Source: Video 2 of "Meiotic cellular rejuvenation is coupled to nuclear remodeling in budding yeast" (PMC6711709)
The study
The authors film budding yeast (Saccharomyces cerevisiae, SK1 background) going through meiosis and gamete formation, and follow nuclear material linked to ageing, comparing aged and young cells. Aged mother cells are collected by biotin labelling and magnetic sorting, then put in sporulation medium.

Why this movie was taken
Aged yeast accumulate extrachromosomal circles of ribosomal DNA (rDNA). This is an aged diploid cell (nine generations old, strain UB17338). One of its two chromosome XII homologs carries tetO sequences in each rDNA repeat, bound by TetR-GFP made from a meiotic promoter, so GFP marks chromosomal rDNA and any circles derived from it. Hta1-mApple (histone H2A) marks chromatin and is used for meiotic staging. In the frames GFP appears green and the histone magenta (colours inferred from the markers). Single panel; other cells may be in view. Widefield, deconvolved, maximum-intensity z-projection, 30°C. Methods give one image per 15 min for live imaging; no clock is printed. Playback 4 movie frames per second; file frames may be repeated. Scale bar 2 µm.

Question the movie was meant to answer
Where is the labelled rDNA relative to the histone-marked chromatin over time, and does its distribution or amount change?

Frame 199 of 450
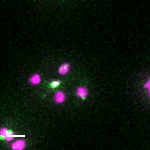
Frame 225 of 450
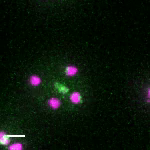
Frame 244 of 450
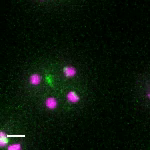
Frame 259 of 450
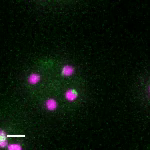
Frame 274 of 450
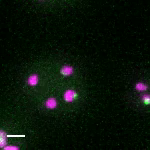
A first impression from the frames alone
The discarded body loses histone before TetR-GFP, and its first loss coincides with a sudden displacement. Seen: at 217 the body is compact with a histone-rich core. At 225 it has moved and become ragged and mostly histone-poor. At 244 it is an almost pure TetR-GFP patch, while the gamete nuclei stay histone-bright. Known: lysis of the mother's vacuole releases proteases and nucleases, and GFP resists proteases. Inference: either histones are stripped before the DNA is cut, or GFP simply outlasts both. The displacement suggests that whatever anchored or enclosed the body failed at the same time. mApple loss through acidity is unlikely to be the whole cause, because GFP is usually the more acid-sensitive fluorophore.

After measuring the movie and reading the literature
Discarded ageing DNA loses histone before its GFP
In one aged yeast cell making spores, the discarded lump of ribosomal DNA shifted, spread out and lost its histone label over about an hour, while the GFP marking the DNA lasted at least one 15-minute image longer; a second cell with a different GFP marker lost both labels together, and whether the DNA itself outlasted the histone was not tested.

When yeast make spores, the mother cell leaves behind a pocket of old nuclear material and later digests it. In this aged cell the pocket holds rDNA circles marked by TetR-GFP and some histone H2A-mApple. Do both labels vanish together?

First the limits. No DNA dye, vacuole marker or swapped tags exist for this cell, so the mechanism is untested. The order holds in 1 of 1 rDNA-labelled cell, but in only 1 of 2 cells with a measurable discarded histone body: in Video 3, nucleolar Nsr1-GFP and histone H2B-mCherry vanish within the same 15 min step (Fig 2B). Nsr1-GFP marks nucleolar protein rather than rDNA directly, so this is an imperfect counter-example.

The movie contains 60 real images, and its clock matches the paper's montage. Up to 300 min after anaphase II the body is compact and carries both labels. At 315 min it lies about 1.4 um away relative to the four gamete nuclei, against steps of at most 0.37 um just before. It is still compact but about 22% poorer in histone. At 330 min it has spread, with fitted GFP unchanged. Histone falls to about 38% at 345 min, 10-23% at 360 depending on method, and none at 375; GFP is at 69, 59 and 43%. Histone in the gamete nuclei is steady, so focus, bleaching and display threshold do not explain the difference. A GFP haze confined to the cell rises over the same images.

Several measurements weaken the first description. Frames 217 and 225 are two images apart. Histone had already declined 24% over the preceding 90 min, so the displacement marks an acceleration rather than clearly the first loss. Moves as large as the jump recur at 360 and 375 min. GFP pixels are clipped until 330 min, so early GFP values rest on a fit.

The likely cause is the paper's own: lysis of the mother's vacuole and digestion of what is left, with GFP known to survive vacuolar proteases. The more interesting reading is that histones are stripped while the DNA stays whole until a nuclease arrives; the paper suggests circles need a separate mechanism, perhaps Nuc1. The lasting GFP patch favours TetR still on DNA, but a membrane remnant could hold GFP too. Passive movement would explain the jump as well as a lost anchor.

The source prints the endpoint: Fig 1C at 375 min shows a GFP patch without histone, unremarked. I found no open paper reporting the order, but Eastwood 2012 was not readable. This is a real single-cell detail whose simplest explanation is ordinary.

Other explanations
1. Histones stripped while rDNA stays intact and TetR-bound, DNA cut later. For: GFP stays as a coherent streak or patch for 45-60 min after histone loss accelerates, where free GFP should diffuse away. Against: Video 3 loses histone and Nsr1-GFP together; no DNA dye; membrane remnants or aggregates could hold GFP. About 15%.

2. Display or threshold effect. Against: the red deficit at 360 min is many null SDs and in-cell red background is not clipped. About 5%.

3. Photophysics or acidity. Against: gamete nuclei keep mApple; acid normally dims GFP more; cytosolic GFP rises. Not excluded: damage to mApple only in the lysate. About 10%. Cytosolic red does not settle release versus destruction: one mask gives +3 to +4.6, the ring analysis 0 to +1. In Video 3 cytosolic red does rise, 12.8 -> 17.2.

4. Slow independent loss of histone (turnover, or bleaching of a fixed pool) over 210-300 min, followed by lysis. For: -24% before any displacement. It explains the early decline but not the loss of the rest in 60 min. About 5% as the main cause.

5. Focus or drift. Against: gamete nuclei stay sharp; images are z-projections. About 2%.

6. Displacement as loss of an anchor or enclosure: untested. Passive movement when the cell interior rearranges fits equally, and the later 11-14 px moves fit free drifting.

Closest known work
Nearest, opened: PMC6711709 (source). Same cell; elimination of both labels, clearance at vacuolar lysis for other cargo, and GFP resistance to vacuolar proteases are reported; separate removal of proteins and of circles is suggested. Left as new: the measured order and timing of histone versus TetR-GFP loss in this one cell.
PMC7529410 (passages opened): the excluded compartment ('GUNC') with Hta1-mApple and nucleoporins; nothing on order of histone and rDNA loss in the passages read.
PMC6993124: search opening only, Nuc1 in gametogenesis. Eastwood et al. 2012 and Eastwood & Meneghini 2015: known only through the source's citations; not found in the open search and not read, so they may hold the closest result.

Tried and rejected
Thresholded body segmentation picked up gamete nuclei from 375 min on; those values were discarded. The 195 min aperture overlapped a nucleus and was ignored. Focus, GFP-to-red bleed-through (the green-only patch at 375 min has no red) and threshold effects were rejected; whole-field bleaching cannot explain the 315-375 min loss. Cytosolic red as a test of release versus destruction was inconclusive. Neighbouring cells in Video 2 are cut by the image edge and were not used. Video 12 was too noisy to judge displacement.

